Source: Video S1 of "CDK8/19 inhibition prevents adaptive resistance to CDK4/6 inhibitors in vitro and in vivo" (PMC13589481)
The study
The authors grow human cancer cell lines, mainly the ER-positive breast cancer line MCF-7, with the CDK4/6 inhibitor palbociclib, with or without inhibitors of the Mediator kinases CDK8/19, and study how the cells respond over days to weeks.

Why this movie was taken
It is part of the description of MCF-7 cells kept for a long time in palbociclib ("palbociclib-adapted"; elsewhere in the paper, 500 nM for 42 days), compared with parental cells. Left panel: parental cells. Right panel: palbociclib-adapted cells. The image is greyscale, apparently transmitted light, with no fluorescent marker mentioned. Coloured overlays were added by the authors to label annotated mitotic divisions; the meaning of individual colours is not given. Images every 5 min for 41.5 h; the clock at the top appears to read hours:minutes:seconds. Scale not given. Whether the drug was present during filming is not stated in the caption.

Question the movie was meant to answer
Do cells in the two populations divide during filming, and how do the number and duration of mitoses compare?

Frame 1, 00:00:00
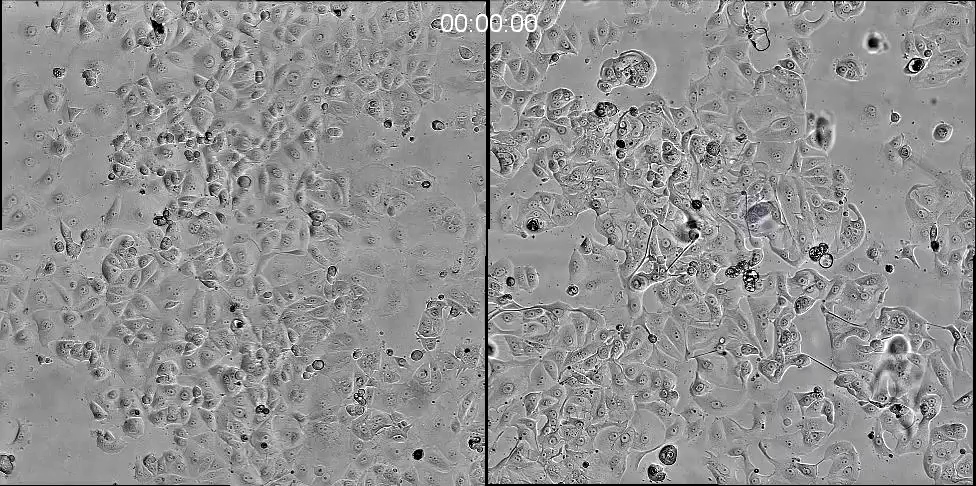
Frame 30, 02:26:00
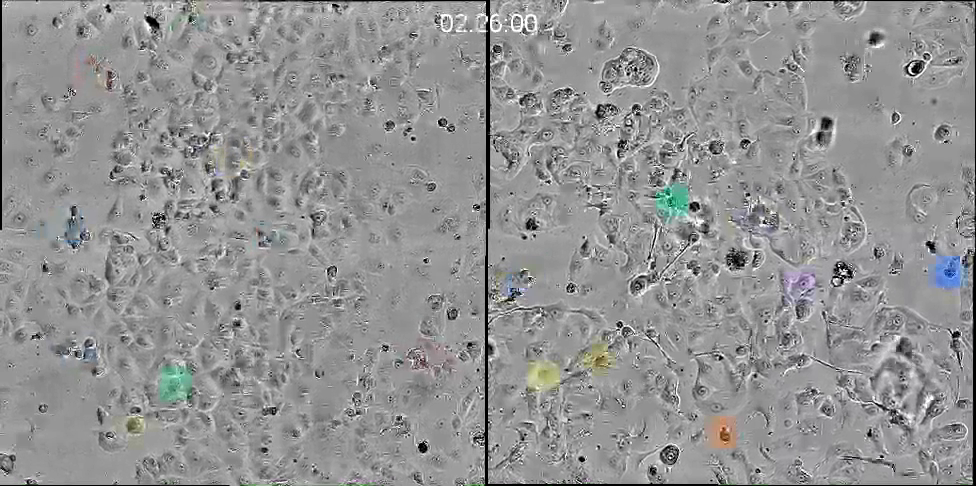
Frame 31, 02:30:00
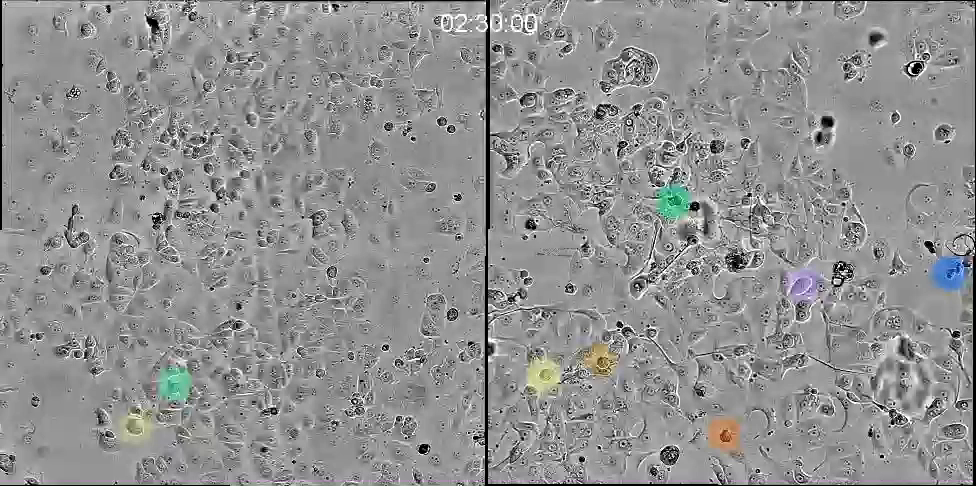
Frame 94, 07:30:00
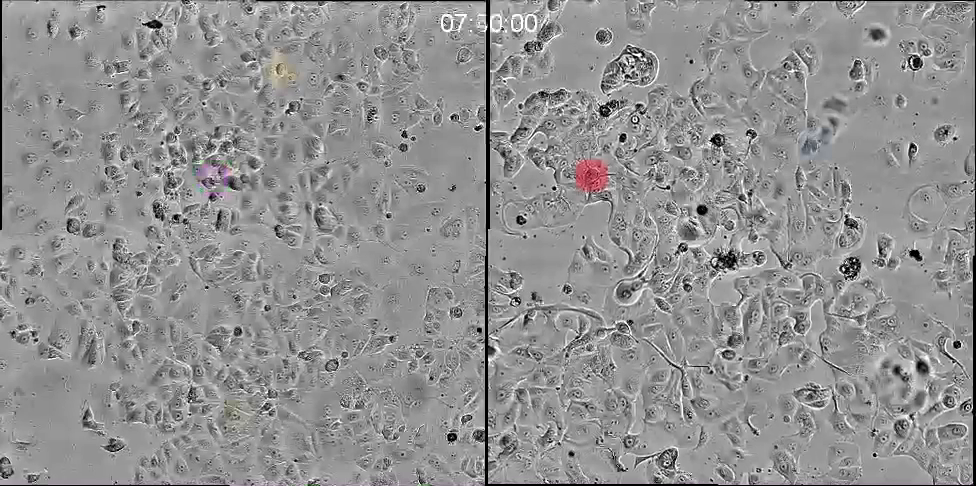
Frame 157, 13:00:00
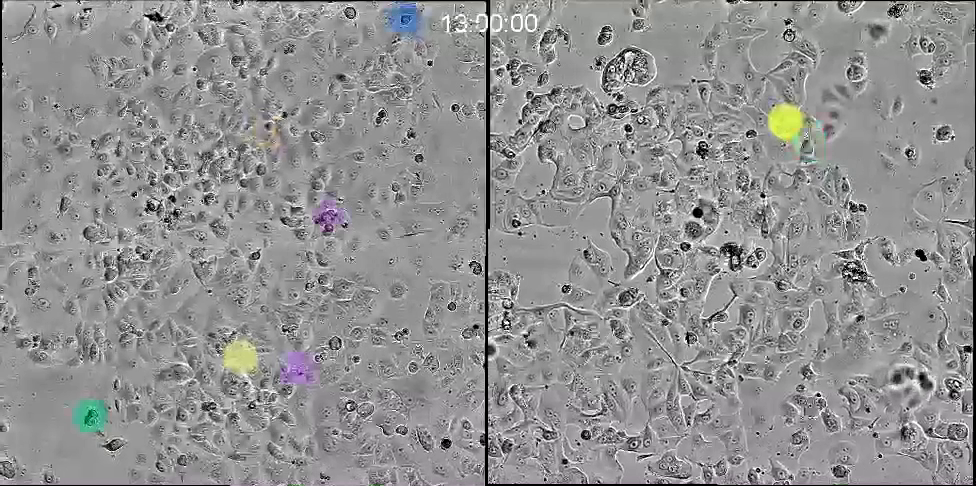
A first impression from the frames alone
Adapted divisions are strongly front-loaded, then nearly stop at about 17-18 h while parental cells continue. Seen: about 32 of 36 adapted marks start before 18 h, including six at once near 02:30, and only four start later (about 21:45, 24:40, 33:25, 35:45). Parental entry continues in waves until about 36 h. Established: G1/S control acts many hours before mitosis, so a collapse at 17-18 h could reflect fewer cells entering S phase near the start of filming. Inference: the adapted rate may not be a steady property. A pre-committed group may have drained after a change in drug, medium or imaging conditions, so one averaged division rate would hide two regimes.

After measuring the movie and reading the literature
Marked divisions nearly stop in drug-adapted cells
In one filmed field of breast cancer cells kept long-term in palbociclib, 30 of the 34 divisions marked by the authors begin in the first 17 of 41.5 hours, while untreated cells in the next panel go on being marked until about 36 hours; the cause is unknown.

The cause could not be tested: the movie has no S-phase marker, no drug or medium record and no replicate field. What can be said is about marks in one field.

Of 34 adapted marks, 30 start before frame 205 (about 17 h) and 4 after; the parental field has 108, continuing until about 36 h. Adapted starts per 6 hours are 10, 10, 10, 1, 1, 1, 1. No uniform simulation out of 1,000 matched the step, and all four quadrants show it. The early part is compatible with a constant rate, so "plateau then step" describes it better than "front-loaded".

Whether division itself nearly stopped is less certain. Fig S6C plots about 48 adapted mitoses, about 14 more than the marks. If all were late, the rate would fall from 1.76 to 0.73 per hour, still significant (p = 0.003) but no near-stop. My mark-independent detector shows no step; it responds mostly to debris and movement and is inconclusive. Looking every 50 minutes after frame 222, and at 148 of 443 candidates, I saw no backlog of divisions but some ambiguous roundings. This was not blind, and overlays kept me from verifying every mark.

Three accounts remain. First, a drained pool: entry into S phase fell near time zero and committed cells finished (about 35%). RPE1 cells behave so after palbociclib (PMC8596008), and the paper says resistance is not maintained on replating; but no disturbance at time zero is documented. Second, culture decline (about 30%): debris rises from the start and the adapted sheet retracts, although the clear retraction begins around frame 275-300, hours after the step. Third, incomplete late marking (about 25%). They may combine.

The paper reports one total per group and mean durations; no time course was found in what I read. I viewed Fig S6 but not the images of Figs 1 and 4. The practical point is narrow: in this field, marks up to about 18 h number 30 adapted and 44 parental, then 4 and 64, so the single 60% reduction averages two periods. Cell numbers could not be measured, so these are not per-cell rates. PMC8922273 already plots mitotic entry over time after palbociclib or its washout; only this adapted-field time course is new. Video S2 cannot test it.

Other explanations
1. Culture decline on the stage, with adapted cells more sensitive. About 30%. For: debris rises from the start and the adapted sheet retracts; parental marks also fall after frame 435. Against: the clear retraction starts around frame 275-300, after the step at 205; parental cells continue to about 36 h, though the panels may come from different wells.
2. Annotation or visibility: late adapted mitoses missed or left unmarked. About 25%, at least as a contribution. For: 34 marks versus about 48 plotted; the mark-independent detector shows no step; ambiguous late roundings. Against: 64 of 108 parental marks start after frame 217; no backlog seen by eye; placing all missing events late still leaves a fall, assuming the figure counts this field.
3. Drug withdrawal and release. About 5%. For: weak early cluster. Against: no delayed rise; early rate roughly flat.
4. Chance or related lineages in one field. About 5%. Against: 0 of 1,000 simulations and agreement of four quadrants.

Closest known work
PMC8596008 (opened, passages), nearest in mechanism: RPE1 cells imaged after palbociclib; G1 cells arrest, S/G2/M cells finish first. Differs: non-cancer line, naive cells, known drug time. PMC8922273 (opened, passages), nearest in measurement: cumulative mitotic entry straight after palbociclib in tumour lines (Fig 7A) and after washout in breast lines including MCF7 (Fig 6E). Differs: up to 7 days of drug in Fig 6E, naive in 7A; figures not viewed. PMC2747574 (opened, passages): MCF-7 time-lapse assigning mitoses to starting phase, with topotecan; gave no usable control timing. PMC13589481 (source): totals only. PMC10620154, PMC12738901 and PMC8718804 (phototoxicity) were search hits only. What is left as new: the time course of marks in one field of 42-day adapted MCF-7 cells. Eight searches found no such report, which is weak evidence of absence.

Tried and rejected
Repeated frames: none. Focus change at the step: none; the spike at frame 240 is in both panels. One sub-region causing the step: no, four quadrants agree. Steady decline from time zero: not favoured, but n = 30 cannot exclude a modest early trend. Hue splitter in a check returned nothing and was replaced. Transient detector: no step in its raw counts and poor specificity, so inconclusive. Nucleus count: dominated by texture, unusable. A crop row in a check fell on empty background. Withdrawn from my first draft: that retraction begins with the step; that main figures could not be viewed; that gradual front-loading is rejected.

